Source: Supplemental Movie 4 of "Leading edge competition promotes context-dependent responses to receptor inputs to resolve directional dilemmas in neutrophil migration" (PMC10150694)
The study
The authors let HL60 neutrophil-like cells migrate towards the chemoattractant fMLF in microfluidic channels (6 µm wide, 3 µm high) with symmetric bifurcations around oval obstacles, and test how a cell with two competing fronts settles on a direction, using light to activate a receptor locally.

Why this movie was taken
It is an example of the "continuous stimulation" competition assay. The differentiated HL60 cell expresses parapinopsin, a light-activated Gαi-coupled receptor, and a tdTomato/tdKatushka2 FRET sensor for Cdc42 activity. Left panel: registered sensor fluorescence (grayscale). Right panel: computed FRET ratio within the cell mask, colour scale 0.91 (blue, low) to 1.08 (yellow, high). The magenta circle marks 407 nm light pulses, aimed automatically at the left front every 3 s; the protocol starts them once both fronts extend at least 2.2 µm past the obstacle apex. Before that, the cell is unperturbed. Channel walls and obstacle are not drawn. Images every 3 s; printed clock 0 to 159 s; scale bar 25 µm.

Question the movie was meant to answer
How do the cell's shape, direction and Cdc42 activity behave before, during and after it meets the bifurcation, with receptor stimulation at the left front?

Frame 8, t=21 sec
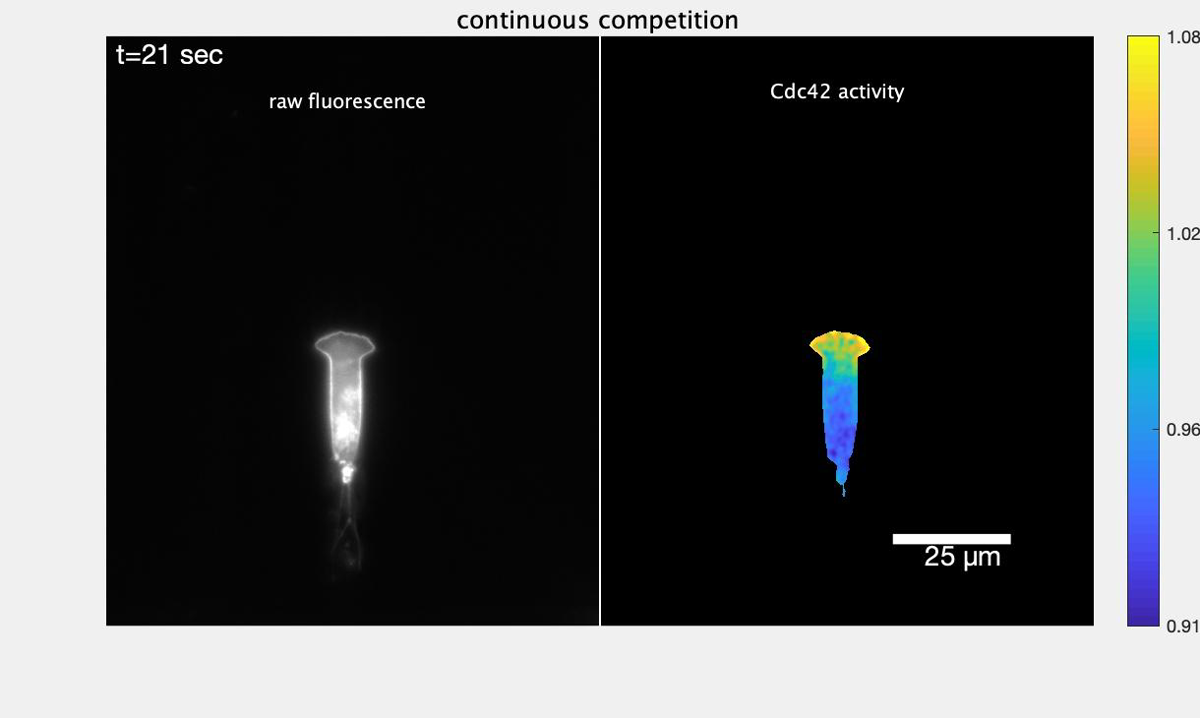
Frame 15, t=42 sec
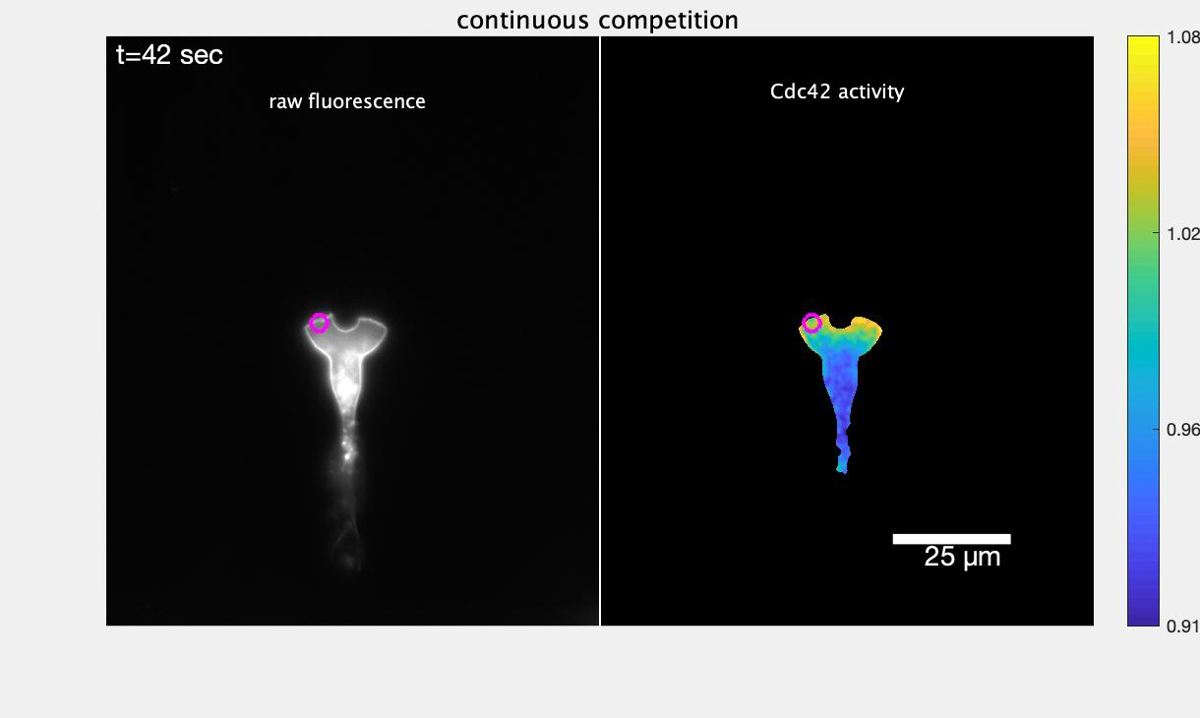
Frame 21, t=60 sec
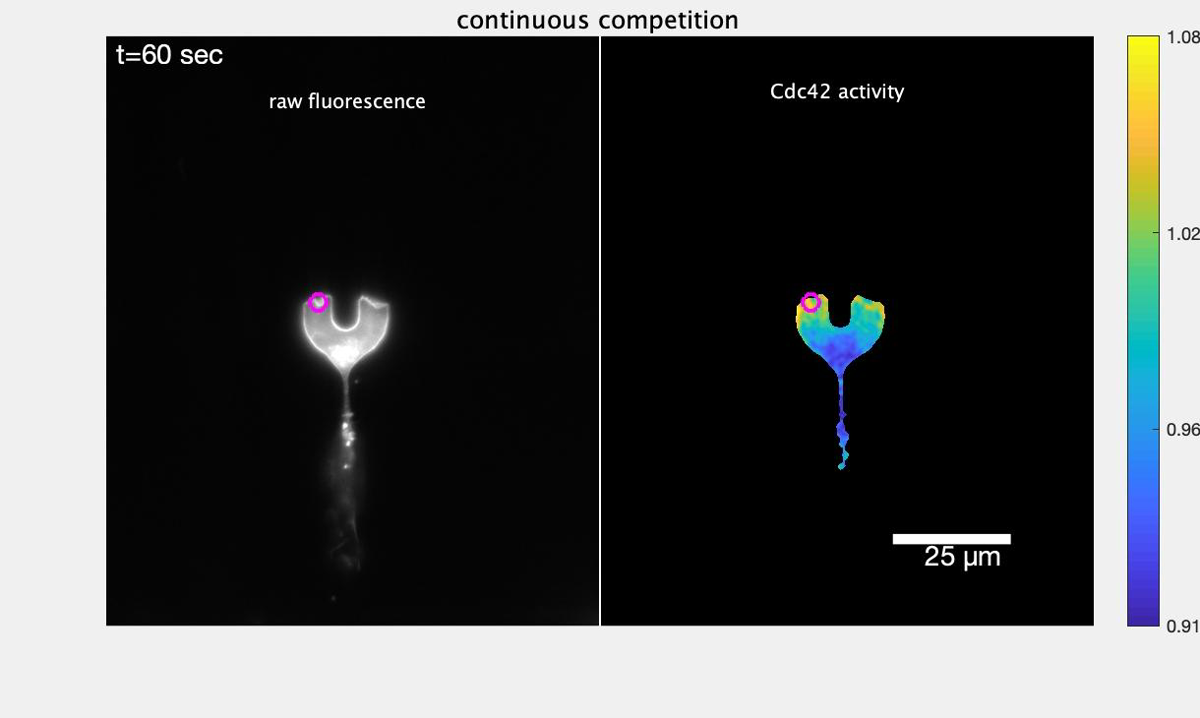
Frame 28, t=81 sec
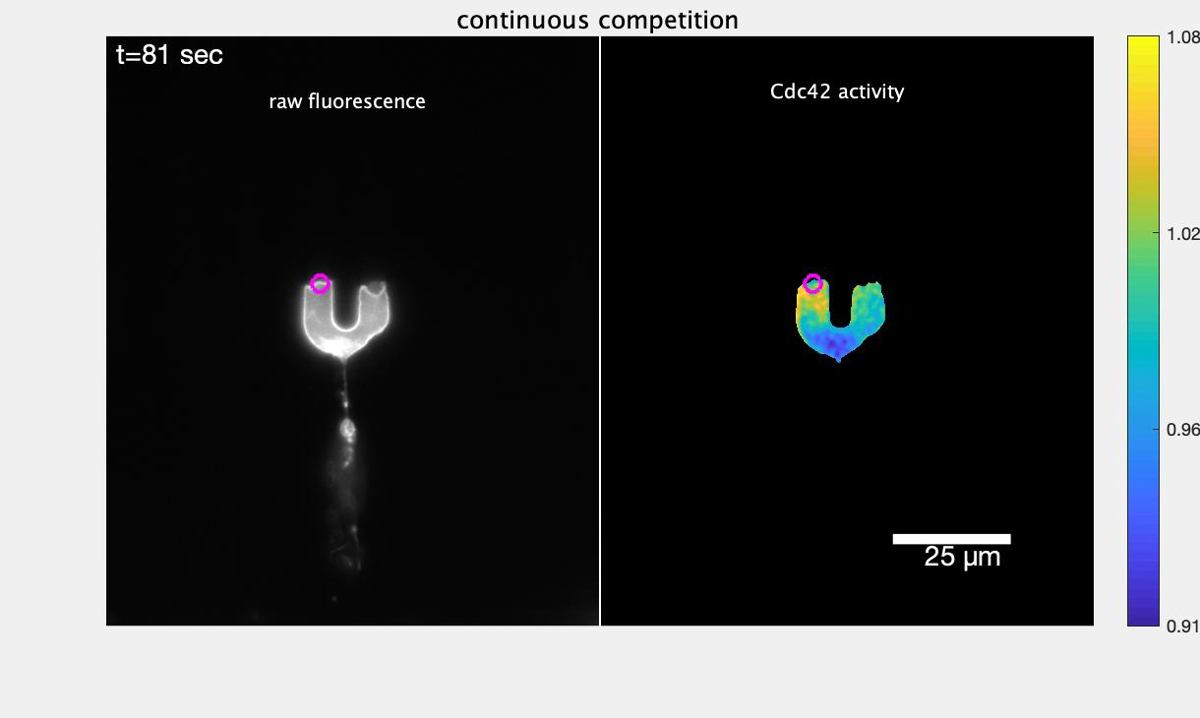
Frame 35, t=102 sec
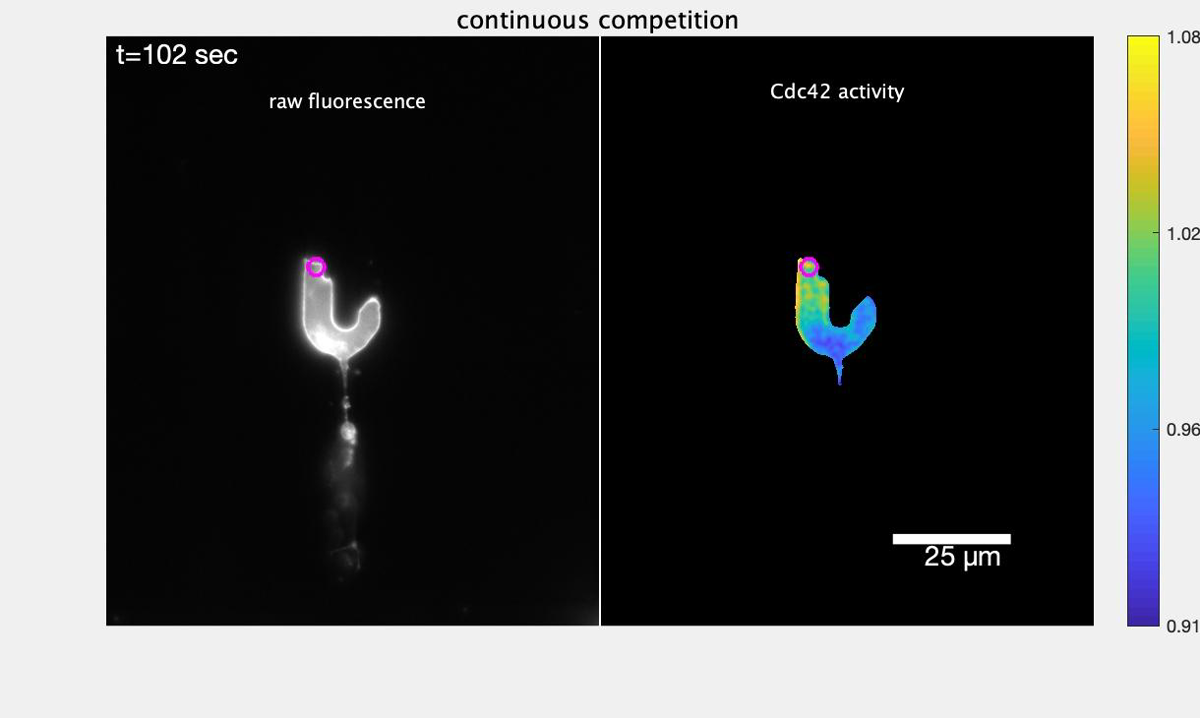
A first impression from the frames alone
The tie may break when the rear reservoir runs out. Seen: while the body empties from the tail (42-66 s), both arms lengthen together. By about 72 s the rear has rounded up against the fork, with only a thin tether behind. Both arms have slowed, and the right outer flank draws inward from about then. The right tip stops near 87 s and retracts from about 90 s while the left advances. Inference: while the tail supplies cytoplasm and membrane, both fronts can grow. Once it is spent, one arm can grow only at the other's expense. Body emptying could then set when the cell decides, while the Cdc42 bias sets which side wins. The left Cdc42 lead existed by 60 s, about 30 s before retraction, so the lead alone does not explain the timing. The notes propose shared resources but do not treat the rear's arrival as the trigger.

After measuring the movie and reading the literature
Losing front retracts after cell rear stops feeding
When a migrating neutrophil-like cell is split between two channels, both arms grow while its rear empties into the fork, and in 6 of 6 cells measured the losing arm pulled back only after that inflow had essentially stopped, but whether the end of inflow causes the retraction is untested.

Cause is untested: nothing in these movies manipulates the rear, and six cells cannot separate rear arrival from cell speed or arm size. What is seen is an order of events.

In the main movie the body below the fork empties from 119 to 6 µm2 between 42 and 69 s while both arms lengthen. Inflow ends at about 68 s, both arms slow, the right peaks at 84-90 s, and by 93 s it has lost more than the 7.2 µm2 that the paper calls a big retraction. The abrupt loss of the tail from the colour panel at 69 s is a masking effect, but the gradual emptying is real.

The order holds in 6 of 6 cells. The lag from end of inflow to big retraction is 20-25 s in five and 47 s in S6; an alternative threshold gives 12-69 s over all six. The stem holds at most 10% of cell area when the loser retracts, so the stated refutation, a loser retracting above a large body, was not met. The loser's slowdown falls within 5 s of the end of inflow in 5 of 6. S7 and S8 were pulsed only once retraction was detected, so light does not set the timing.

Several measurements go against a trigger. The loser slows 5 s before inflow ends in 2 of 6. The rear is not spent in 3 of 6. Arms still grow for 11-35 s after inflow ends, so growth is not at once zero-sum. The winner speeds up in S7. Projected area does not rise in S5, and its rise is not new in S6. Front speeds in S8 diverge before inflow ends. Loser arm area at its peak varies less (CV 0.21) than the lag (0.38), so arm size is at least as good a timer. In the main movie the early Cdc42 lead is gone at 75-81 s, so it does not explain timing either; in S7 and S8 the winner's lead precedes the end of inflow.

My reading, inferred, is that the end of inflow marks the change from growth fed by the rear to growth drawn from the crotch (shrinking in 6 of 6) and from stretching. This fits the authors' model in which stretching weakens both fronts. Simple conservation of volume, with faster cells doing everything sooner, explains much of it without a trigger.

The paper shows the coincidence in Figs. 1C-D, 3D and 5C but I found no plot of it. The nearest model concerns competing arms at junctions; its single-junction predecessor could not be checked. The test is stem area against retraction onset across the authors' hundreds of cells, controlled for speed and arm size, then pinning the rear.

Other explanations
(a) Conservation plus common speed, no trigger (about 55%; can coexist with the stretching account). A confined cell of near-fixed volume must empty its stem to fill two arms, and faster cells do everything sooner (Supplementary Fig. 1B, rs = -0.577). For: break and retraction times measured from arms-start correlate at r = 0.999 in 5 cells, but share an origin and are driven by S6 (0.976 without it); emptying rate vs lag Spearman -0.65, p = 0.16, n = 6. Against: nothing decisive. (b) Arm size sets the time (about 30%). For: loser area at peak 65, 75, 83, 51, 56, 50 µm2, CV 0.21, tighter than the lag (0.38) or arms-start-to-retraction (0.66). Against: volume conservation ties arm size to emptying, so it is not separable here. (c) Gradual stretching independent of rear arrival (the paper's model, about 30%). For: smooth rise in Fig. 4D/G; loser slows slightly before the break in 2/6. Against: slowdown and break fall within 5 s in 5/6. (d) Light pulses as timer (under 5%): S7 and S8 are pulsed only once retraction is detected, S1 is not an optogenetic movie, and all three have lags of 22-25 s. (e) Cdc42 lead as timer (about 15%). For: the winner leads before the break in S7 and S8. Against: no lead at 75-81 s in main; no consistent winner lead before about 200 s in S6; in S7 the lead exists about 40 s before retraction. (f) Mask artefact (under 5%): order survives tether removal, three fit windows, three thresholds, and the actin channel of S1. Percentages overlap.

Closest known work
Nearest opened: PMC10150694 (source). Same cells and device; says mechanical stretching weakens both fronts and opens them to bias. What is left as new is only the measured order and closeness in time, in 6 cells, between end of rear inflow, loser slowdown and retraction. PMC12757058 (opened at passages): model and experiments with macrophages and endothelial cells over several junctions; arms compete in a seesaw manner with a fixed total inhibitor and elastic length; junction residency time treated; rear arrival as trigger not found in the passages read. Its cited single Y-junction model (ref. 8) could not be found, and may already cover a shrinking rear arm. Abstracts only: PMC4900667 (membrane tension as long-range inhibitor of actin assembly in neutrophils, no fork); PMC7265309 (dendritic cells retract protrusions via microtubule loss and RhoA); PMC6863396 (low rear membrane tension drives rear retraction).

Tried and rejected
First fork segmentation placed the entrance too low and failed elsewhere; replaced by a width rule. Rear-tip position rejected because tether and beads make it jump. Immediate zero-sum growth rejected. 'Reservoir spent' narrowed to 'inflow ends' (3 of 6 keep a residue). Pulses as timer rejected (S1, S7, S8). A sustained Cdc42 lead in main was not found. A fixed delay is not established: lag CV 0.38 against 0.21 for loser area. S2, S3 and S9 not opened (five-movie limit).

